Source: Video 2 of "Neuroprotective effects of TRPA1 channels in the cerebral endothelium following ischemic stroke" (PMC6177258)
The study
The authors ask whether low oxygen acts on TRPA1, a calcium-permeable channel, in endothelial cells of brain arteries, and whether this matters for artery diameter and stroke damage. For calcium imaging they made a new mouse line, Tek:Gcamp6f, designed to express the fast calcium sensor GCaMP6f in endothelial cells.

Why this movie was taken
It is one of four movies trying the new mouse in different vessels (cerebral, mesenteric, skeletal muscle, pulmonary). This one is a mesenteric artery, cut open and pinned flat (en face) with the endothelium facing up, in warm (37°C) normoxic saline. No stimulus is mentioned. EGTA-AM and CPA, used elsewhere to isolate calcium influx, were not added. Single greyscale panel; GCaMP6f is brighter when calcium rises. Methods: 60x objective, 512 × 512 pixels at 0.27 µm (about 138 µm across), 30–55 frames/s. No scale bar. The printed clock runs 00:00 to 00:47, probably min:s, although the methods give 20–30 s recordings.

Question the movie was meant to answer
Can calcium signals be recorded in this endothelium without added stimulation, and if so, where, how often and in what form?

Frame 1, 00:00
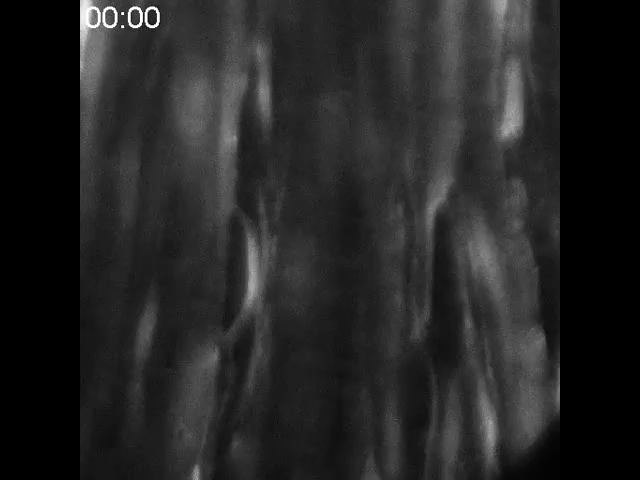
The endothelium of this mesenteric artery is a one-cell-thick sheet whose spindle-shaped cells align with the vessel's long axis, as blood flow normally shapes them; here they appear as long, nearly parallel strips. In arteries generally, endothelial calcium rises when IP3 receptors release it from the endoplasmic reticulum or when membrane channels, including TRP channels, admit it from outside. That calcium opens SK and IK potassium channels and stimulates nitric oxide synthase, so the underlying muscle relaxes. Much of this signalling can be local, including at projections that reach the muscle through the internal elastic lamina.

Cutting the artery open removes blood flow and normal pressure. Without CPA or EGTA-AM, the stores can still fill and calcium can still spread, so this recording asks what the cells do unprompted, whether by release, influx or both.

At the start, GCaMP6f signal is very uneven: a few slender cells or cell parts are bright, broader neighbours are dim, and some strips are nearly dark. That could reflect resting calcium, but also patchy sensor expression, or folds in the sheet that thicken some parts and carry others out of focus. One frame cannot identify an active cell; only a change against its own baseline can.

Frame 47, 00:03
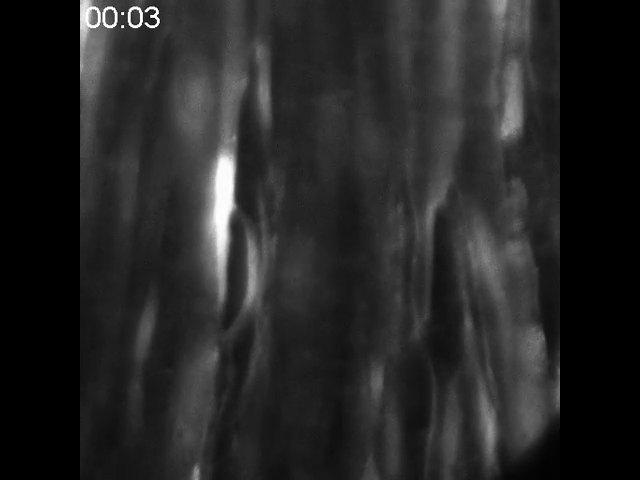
One endothelial cell has launched a calcium wave without any added stimulus. GCaMP6f flares in a patch about 15 µm long, around 1.5 s into the recording, in a strip that was dim until then. Over the next 1.5 s the patch lengthens both ways along the cell's long axis to roughly 45 µm, one front advancing near 13 µm/s and the other slowing. The middle stays bright as the wave extends, which favours regenerative release from IP3 receptors, calcium from one cluster triggering the next, over passive spread from one channel opening. Influx could still have started it, and display saturation hides the peak.

The adjoining strips stay at baseline, so calcium is apparently not crossing cell borders; the surrounding haze is probably out-of-focus light. A second cell shows a smaller rise, about 15 µm long and 4 µm wide, which begins near 0.5 s and is still climbing slowly at 3 s without travelling, so local signals also occur here. In rat mesenteric endothelium, unstimulated cells likewise show a range from focal events to waves (PMC6341391). The strips that were brightest at the start did not flare, so resting brightness does not mark the active cells.

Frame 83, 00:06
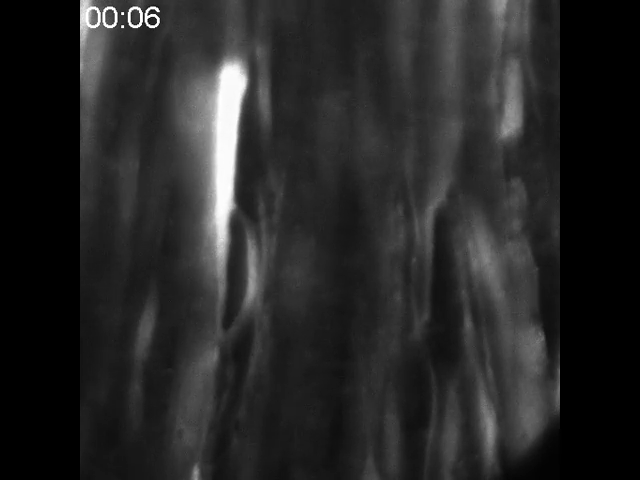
The calcium wave keeps travelling along the same endothelial cell in one direction while its other end begins to recover. The advancing front covers about 25 µm in 3 s, near 9 µm/s, and stays sharp and saturated without slowing progressively. Calcium diffusing from a single source would slow and fade, so this strengthens the case for regenerative IP3-receptor release, though the frames do not identify the channel. At the opposite end GCaMP6f dims and the bright zone draws back several micrometres, probably as SERCA and plasma-membrane pumps clear calcium there. The middle stays bright, so release or influx probably still matches removal.

The adjoining strips along its sides do not flare. Only a hazy patch alongside begins to brighten a little from about 4.5 s, as the front draws level; this could be glare or a small rise in an out-of-focus neighbour. The wave passes without a pause, which suggests a single long cell, although an unseen end-to-end junction is possible.

The smaller signal in the second cell peaks near 4 s and has lost most of its height by 6 s, without travelling: a local event lasting about 6 s. Its slow climb suggests continued release or influx at one site more than a single brief opening.

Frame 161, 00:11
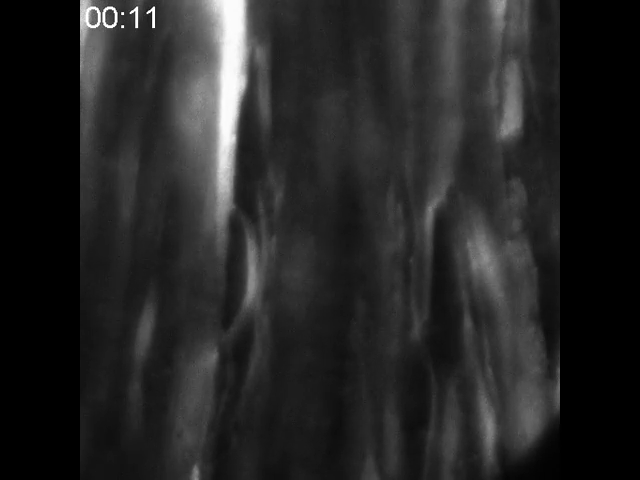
Calcium release in the active endothelial cell keeps moving down its length while the region where the wave began recovers. The front advances about 15 µm in just over a second, slightly faster than before, and leaves the field by about 7.5 s. Behind it, the saturated GCaMP6f zone retracts about 20 µm by 11 s. The cell is clearing calcium in roughly the order it rose, probably by SERCA and plasma-membrane extrusion. A front that outruns its fading origin supports local regeneration, probably through IP3 receptors, rather than supply from one entry site.

The lit path now exceeds 75 µm, long for one endothelial cell, so an end-to-end cell border looks more plausible than I suggested. The hazy patch beside it gains about a fifth by 7.5 s and then holds without spreading.

Two local sites change on the other side of the field. A spot a few micrometres wide at a narrow strip's tip brightens near 8 s and fades over the next 2–3 s, probably another local calcium event. In a broader strip, an edge patch about 9 µm long that has been raised since the recording began drops by about a quarter between 7 and 9 s, without its outline shifting. This looks like the end of a sustained local calcium rise.

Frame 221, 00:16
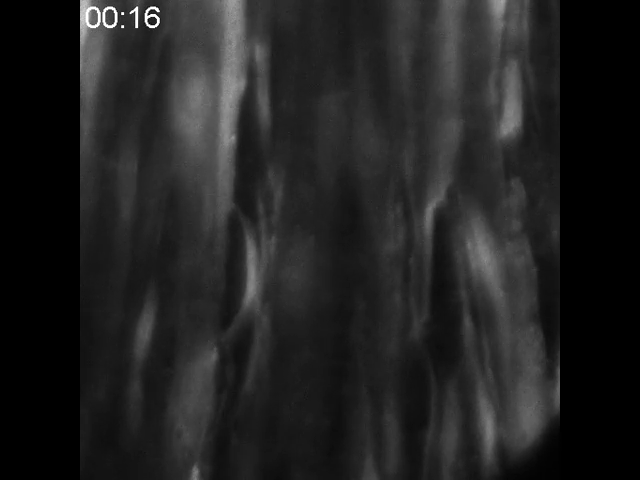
Calcium is now being cleared along the whole visible length of the active endothelial cell, or cell pair, so the wave ends as a single transient. GCaMP6f loses saturation by about 13–14 s and falls to a modest, fairly even level by 16 s. GCaMP6f normally releases calcium faster than this at 37°C, so the seconds-long decline probably reflects SERCA and plasma-membrane extrusion outpacing residual release or influx. The strip still stands clearly above its own starting level, so recovery is incomplete. No second wave starts, perhaps because IP3 has fallen or its receptors are briefly refractory.

The fade is now more uniform than the retreating edge I described, so clearance only partly follows the order of the rise. The hazy patch alongside keeps nearly all of the signal it gained while the cell dims, so that gain was not mainly glare from the wave; a small, lasting rise in an out-of-focus neighbour is likelier.

A spot a few micrometres wide among fine strands brightens at 13–14 s and fades within about a second, probably another local event. The edge patch that switched off at 7–9 s also flickers up by about a quarter near 14 s, so the same site can act more than once. Most other cells launch nothing.

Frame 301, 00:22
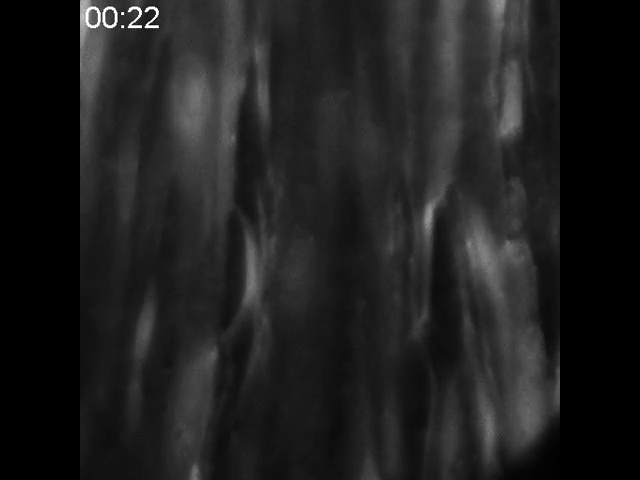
The active endothelial cell, or cell pair, finishes its recovery: GCaMP6f keeps dimming along the visible strip, faster until about 19 s and then more slowly. By 22 s the strip is back near its own starting level once the gradual dimming of the quiet tissue, probably bleaching, is allowed for. A slowing decline fits SERCA and plasma-membrane extrusion working against a shrinking calcium load, with release or influx now small. The strip fades with no new flare, so calcium returns toward rest without triggering another IP3-receptor cycle. Whether stores have refilled cannot be seen.

The hazy patch alongside fades no faster than quiet tissue and is now brighter than the strip itself, which strengthens the case for a separate source.

On the other side of the field, about 8 µm of the bent edge of a narrow strip brightens three times, near 17.5, 20 and 22 s. Its outline does not shift as it flashes, so repeated local release or influx at one site is likelier than tissue movement, though a small focus change is not excluded. From about 21 s the blunt tip of a broader strip near the sheet's margin also begins to brighten. No other cell launches a wave, so such large events appear infrequent here.

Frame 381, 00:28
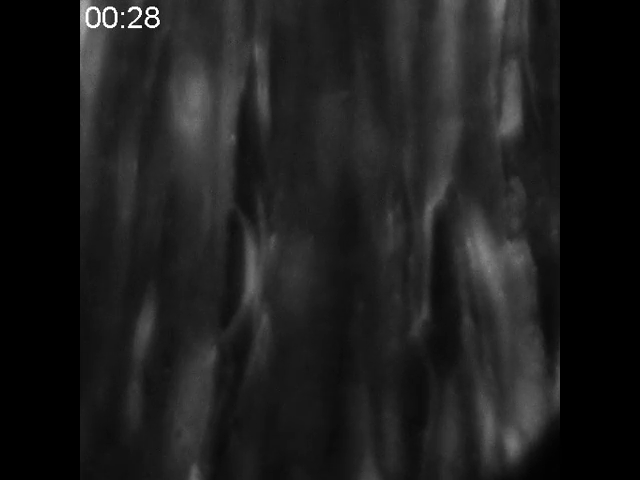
The endothelium has returned to mostly local calcium signalling, with a new event just starting in a cell near the margin of the visible sheet. There GCaMP6f rises in a patch roughly 5 µm wide that was at baseline a second earlier. Such a small, abrupt rise fits release from a cluster of IP3 receptors or influx through a few channels. With only its onset visible, neither its source nor whether it will spread can be judged.

The most sustained local signal lies at the blunt tip of a nearby broad strip, where about 6 µm stays raised by roughly a third from 22 to 27 s, with two peaks, and then subsides without spreading. The bent strip's flare at 22 s fades within about 2 s, its outline holding position, which fits a local calcium transient. Between these events, a slender segment about 9 µm long in another strand brightens at 25 s and is nearly back to baseline by 27 s, probably another local transient.

The cell, or cell pair, that carried the wave does not fire again, and the hazy patch beside it changes little. Small, unsynchronised events therefore outnumber large waves so far.

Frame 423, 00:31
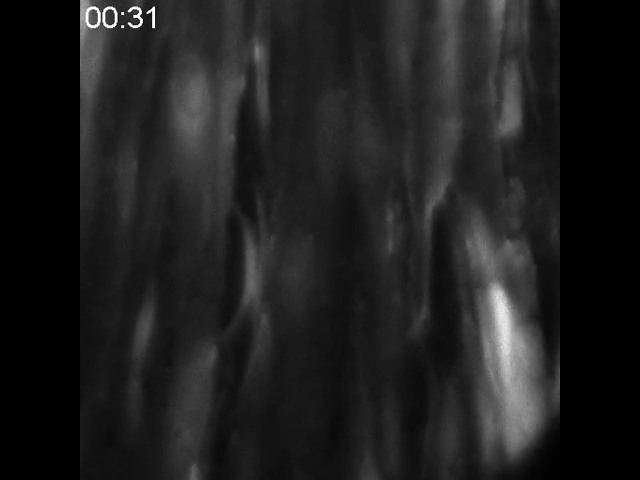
A second endothelial cell, on the opposite side of the field from the first wave, has now launched its own large calcium wave. The patch I called a possible local event was this wave's beginning, or its edge entering view, since it may have started beyond the visible sheet. GCaMP6f brightens along the cell's long axis over about 40 µm in 3 s, roughly 14 µm/s and somewhat faster than the first wave.

The front stays sharp without slowing steadily, and the signal becomes brighter farther along than at the starting patch. Both favour regenerative calcium release, probably through IP3 receptors, over diffusion from one source.

Two parallel bands advance almost together beside a broader, dimmer rise. They could be parts of one folded cell or coupled neighbours; out-of-focus light may add to the haze. The starting region remains raised, so clearance has not yet overtaken supply.

The earlier wave's cell, or cell pair, stays quiet, so the two waves seem independent.

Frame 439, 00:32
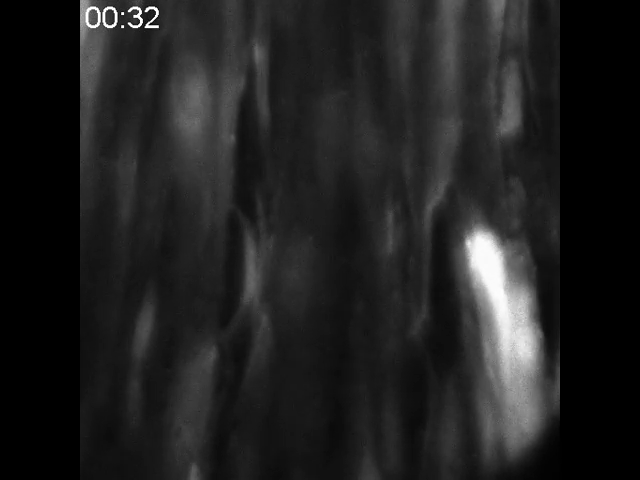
The second calcium wave is still gaining strength as it travels: the front advances another 15–18 µm along the endothelial cell in just over a second, near 15 µm/s, and GCaMP6f saturates behind it. A front that brightens with distance, without slowing steadily, again fits regenerative release, probably through IP3 receptors. The starting region remains raised, so removal has not yet caught up with supply.

The broader rise alongside now looks like a real signal rather than mostly the out-of-focus haze I allowed for. Late in the interval a distinct patch flares partway along the adjacent strip, 1–2 s after the main front passed that level and roughly 15–20 µm behind it, while tissue beside the brightest tip stays dim, where glare should be strongest. The flare begins within a few micrometres of the edge patch that was raised for the first 7 s and flickered at 14 s, so the neighbour may be firing from a site already prone to release. A signal from the first cell could have triggered it, or it could be firing independently; another part of one folded cell remains possible.

Elsewhere the sheet, including the first wave's cell or cell pair, shows no other wave, so the activity remains local.

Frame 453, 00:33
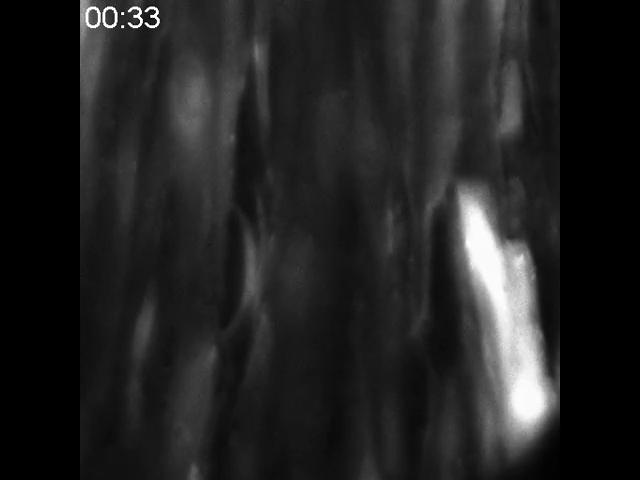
The neighbouring strip is now running its own calcium wave, and it spreads both ways from the patch where it began partway along. One front travels toward the margin of the sheet, opposite to the first cell's wave, covering about 15–20 µm in a second and intensifying into a saturated, rounded spot about 10 µm wide, perhaps a thicker part of the cell near its nucleus or a strong release site. It shows no sign of slowing. The other front runs about 12 µm the opposite way, at 13–14 µm/s, and fills the strip to a blunt edge that stays put, probably a cell border. Meanwhile the original front advances another 12–14 µm along its own cell, at 12–13 µm/s and so a little slower.

A separate starting point and a second pair of fronts fit two cells better than one folded cell, though the frames do not exclude a fold. The first cell's wave may have triggered the neighbour, which then regenerated the signal through its own IP3 receptors. Calcium or IP3 crossing gap junctions is one possible link, but in mesenteric endothelium waves evoked by IP3 uncaging pass between cells without relying on gap junctions, through G-protein-coupled receptors on the receiving cell (PMC12243451). Coincidence remains possible. Tissue beyond the blunt edge stays dim, so any coupling is limited.

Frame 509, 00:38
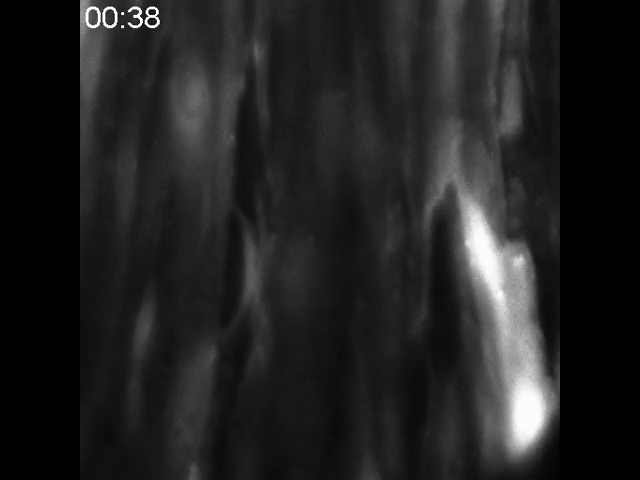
Both active endothelial cells pass from spreading calcium to holding and clearing it. In the first, the front runs on past the apex of the dark gap at about 12 µm/s, still sharp, and stops near 34.5 s at a rounded contour. The tissue it lights there looks faint, but it started very dim: GCaMP6f rises about threefold over its own baseline, a change as large as can be read in the bright, saturated segment. The wave therefore does not appear to fail before it stops. It probably fills a thin or poorly labelled end of the cell and halts at a cell border. Beyond that contour, only a slower, diffuse rise appears, and the bent strip across the gap gains about a sixth near 36 s, which could be weak coupling, local activity or scattered light.

The neighbour's marginal front completes the last several micrometres by about 34 s, then the spot there stays saturated. The shafts of both cells dim from about 33–34 s, probably through SERCA and plasma-membrane extrusion, and the first cell's saturated zone narrows and shortens. The marginal peak and a small spot near the neighbour's blunt end outlast this fade. Local release or influx could sustain them, and that end did show a local rise at 22–27 s, though thicker, sensor-rich regions remain possible.

The rest of the sheet launches no further wave.

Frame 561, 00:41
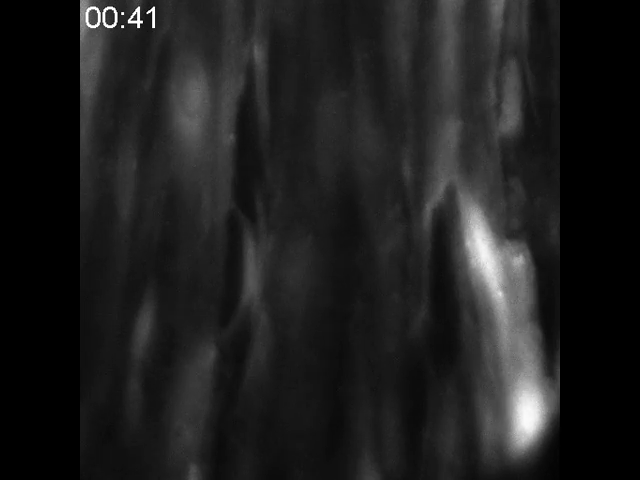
Both active endothelial cells are now steadily clearing calcium, with no sign of another release cycle. GCaMP6f dims smoothly along both shafts over about 3 s. The first cell's bright segment loses its saturation, and the neighbour's marginal peak shrinks to a smaller saturated core without moving. About 13 s after this episode began, the cells are at roughly the stage the earlier wave's cell reached after 12 s, which suggests similar removal, probably by SERCA and plasma-membrane extrusion.

The small spot near the neighbour's blunt end stays in place and dims with its surroundings. This weakens my suggestion that local release or influx sustains it; a thicker or sensor-rich site now seems likelier. The same may hold for the marginal peak, perhaps the thick region around a nucleus, but saturation hides its early decline. The faint end of the first cell beyond the apex of the dark gap clears along with the rest, and nothing is relaunched from it.

Local signalling continues elsewhere. In a slender cell beside the first wave's strip, a segment about 7 µm long brightens by roughly 40%, peaks near 39 s and is almost back by 41 s without spreading. That is probably a local calcium transient, far from the two clearing cells and independent of them.

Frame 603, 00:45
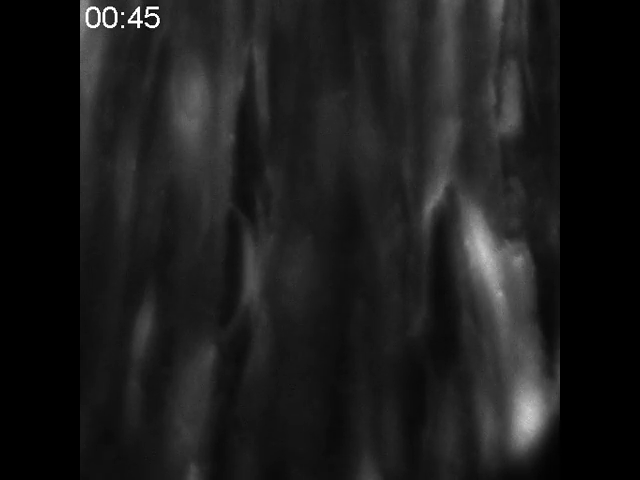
Both active endothelial cells keep clearing calcium as single transients, with no renewed release. GCaMP6f dims smoothly along the two shafts, and the neighbour's marginal peak loses its saturated core by about 42 s, then fades in place. With saturation gone, its decline can be followed: it falls with the rest of the cell instead of holding a plateau. That favours a thick, perhaps nuclear, region over a site of continuing release or influx, and fits SERCA and plasma-membrane pumps lowering calcium throughout the cell.

Across the dark gap from the first cell, the bent strip that flashed at 17–22 s is active again. A segment about 5 µm long peaks briefly near 43 s and then settles slightly above its level at 41 s, while the large cells dim. Glare from them should fade too, and the strip's outline does not move, so this is probably another small local calcium rise. Its earlier flashes came before the large wave, so it need not have been triggered by calcium or IP3 creeping round the apex, although weak coupling or a slight change in focus remains possible. It has not become a wave, and no other cell launches one.

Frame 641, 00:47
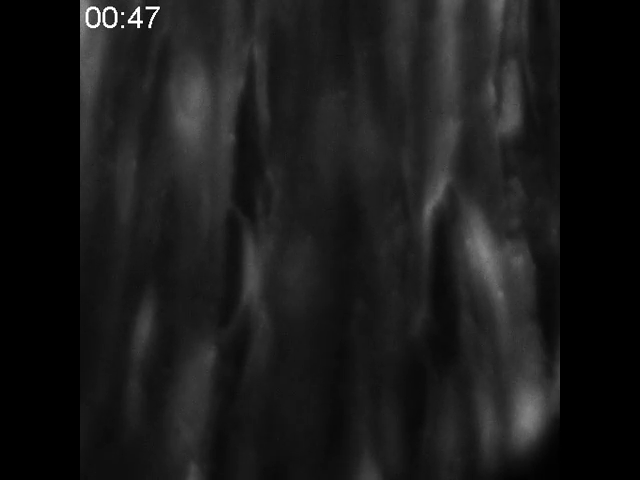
Both active endothelial cells are close to the end of their recovery when the recording stops. GCaMP6f along the neighbour's shaft is already at or below its pre-wave level, and the first cell's bright segment is within about a tenth of it. The neighbour's marginal peak, still fading in place, remains about a fifth above. The gradual dimming of the whole sheet makes these comparisons slightly generous. The bright segment and marginal peak fall at a similar pace, which further weakens the idea of continuing release or influx at that peak and fits SERCA and plasma-membrane pumps working in both cells.

The bent strip across the dark gap stays modestly raised while the large cells dim, so glare is not its main source. It neither spreads nor clearly fades, which could mean a sustained local rise or a small focus shift.

Over 47 s without added stimulus, this endothelium produced one isolated wave, one pair of adjacent waves and several probable local events, some of them repeated at the same sites, while most visible cells launched nothing. Regenerative IP3-receptor release explains the waves best, but without blockers the movie cannot separate release from influx or assign a role to TRPA1.

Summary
Arterial endothelial cells generally raise calcium by releasing it from the endoplasmic reticulum through IP3 receptors or admitting it through membrane channels; the rise opens SK and IK channels and stimulates nitric oxide synthase, relaxing the muscle. Here, without added stimulus, one dim cell fires at about 1.5 s. Its wave runs lengthwise at roughly 9–13 µm/s, lights more than 75 µm (possibly two cells end to end), leaves the field by about 7.5 s and is back near its starting level by 22 s. At about 28 s another cell near the sheet's margin begins a wave of 12–15 µm/s. At 32 s a neighbouring strip fires partway along and its wave spreads both ways. Spreading stops by about 34.5 s; by 47 s one strip's shaft has recovered and the rest nearly so. Small events, about 5–15 µm long and mostly lasting 1–6 s, appear elsewhere, some repeatedly at one site. Sharp fronts that do not fade with distance favour regenerative release, probably through IP3 receptors, with SERCA and plasma-membrane pumps probably ending each transient.

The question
Partly. Calcium signals can clearly be recorded here without added stimulation: comparing 00:00 with 00:11, and 00:31 and 00:38 with 00:47, shows large rises and recovery in particular cells. Waves arose in two regions, and local events in scattered strands. The forms were one isolated wave, an adjacent pair and several probable local events. How often is only roughly answered: two wave episodes in 47 s of one field, if the clock is real time. Missing cell borders prevent a rate per cell, and folds or focus make some small events uncertain. Quiet tissue dims smoothly by about a quarter to two fifths, probably bleaching, so levels far apart in time cannot be compared directly. Cutting and pinning may also provoke activity. Release, influx and TRPA1's role were not separated.

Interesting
1. A second strip fired (00:32) 1–2 s after a wave passed beside it, and spread both ways from its own starting point. The first wave may have triggered it; coincidence or one folded cell remains possible. Gap junctions are one candidate link, but in mesenteric endothelium waves evoked by IP3 uncaging crossed cells without relying on them (PMC12243451). Confidence: moderate for two cells, low for coupling. Test: label borders, block connexins and, separately, Gq signalling, and compare paired firing with chance.

2. The later wave passed the dark gap's apex at nearly full speed and stopped at a rounded contour near 34.5 s. Its faint tip still rose about threefold over baseline, so it probably filled the cell and met a border instead of dying out. Such borders could limit how far an artery segment is recruited. Confidence: moderate for the sharp stop, low for a border. Test: border labelling, focal stacks, and IP3 uncaging on both sides.

3. Some sites act again. The second strip's wave began within a few micrometres of a patch raised from 00:00 to 00:07 that flickered at 00:14, and one bent strip flashed near 17.5, 20, 22 and 43 s. In rat mesenteric endothelium one site can produce repeated events of different spread, and spontaneous events continue without external calcium (PMC6341391). Confidence: fairly high for repetition, low for the mechanism. Test: longer recordings, external calcium removal, and IP3-receptor block.

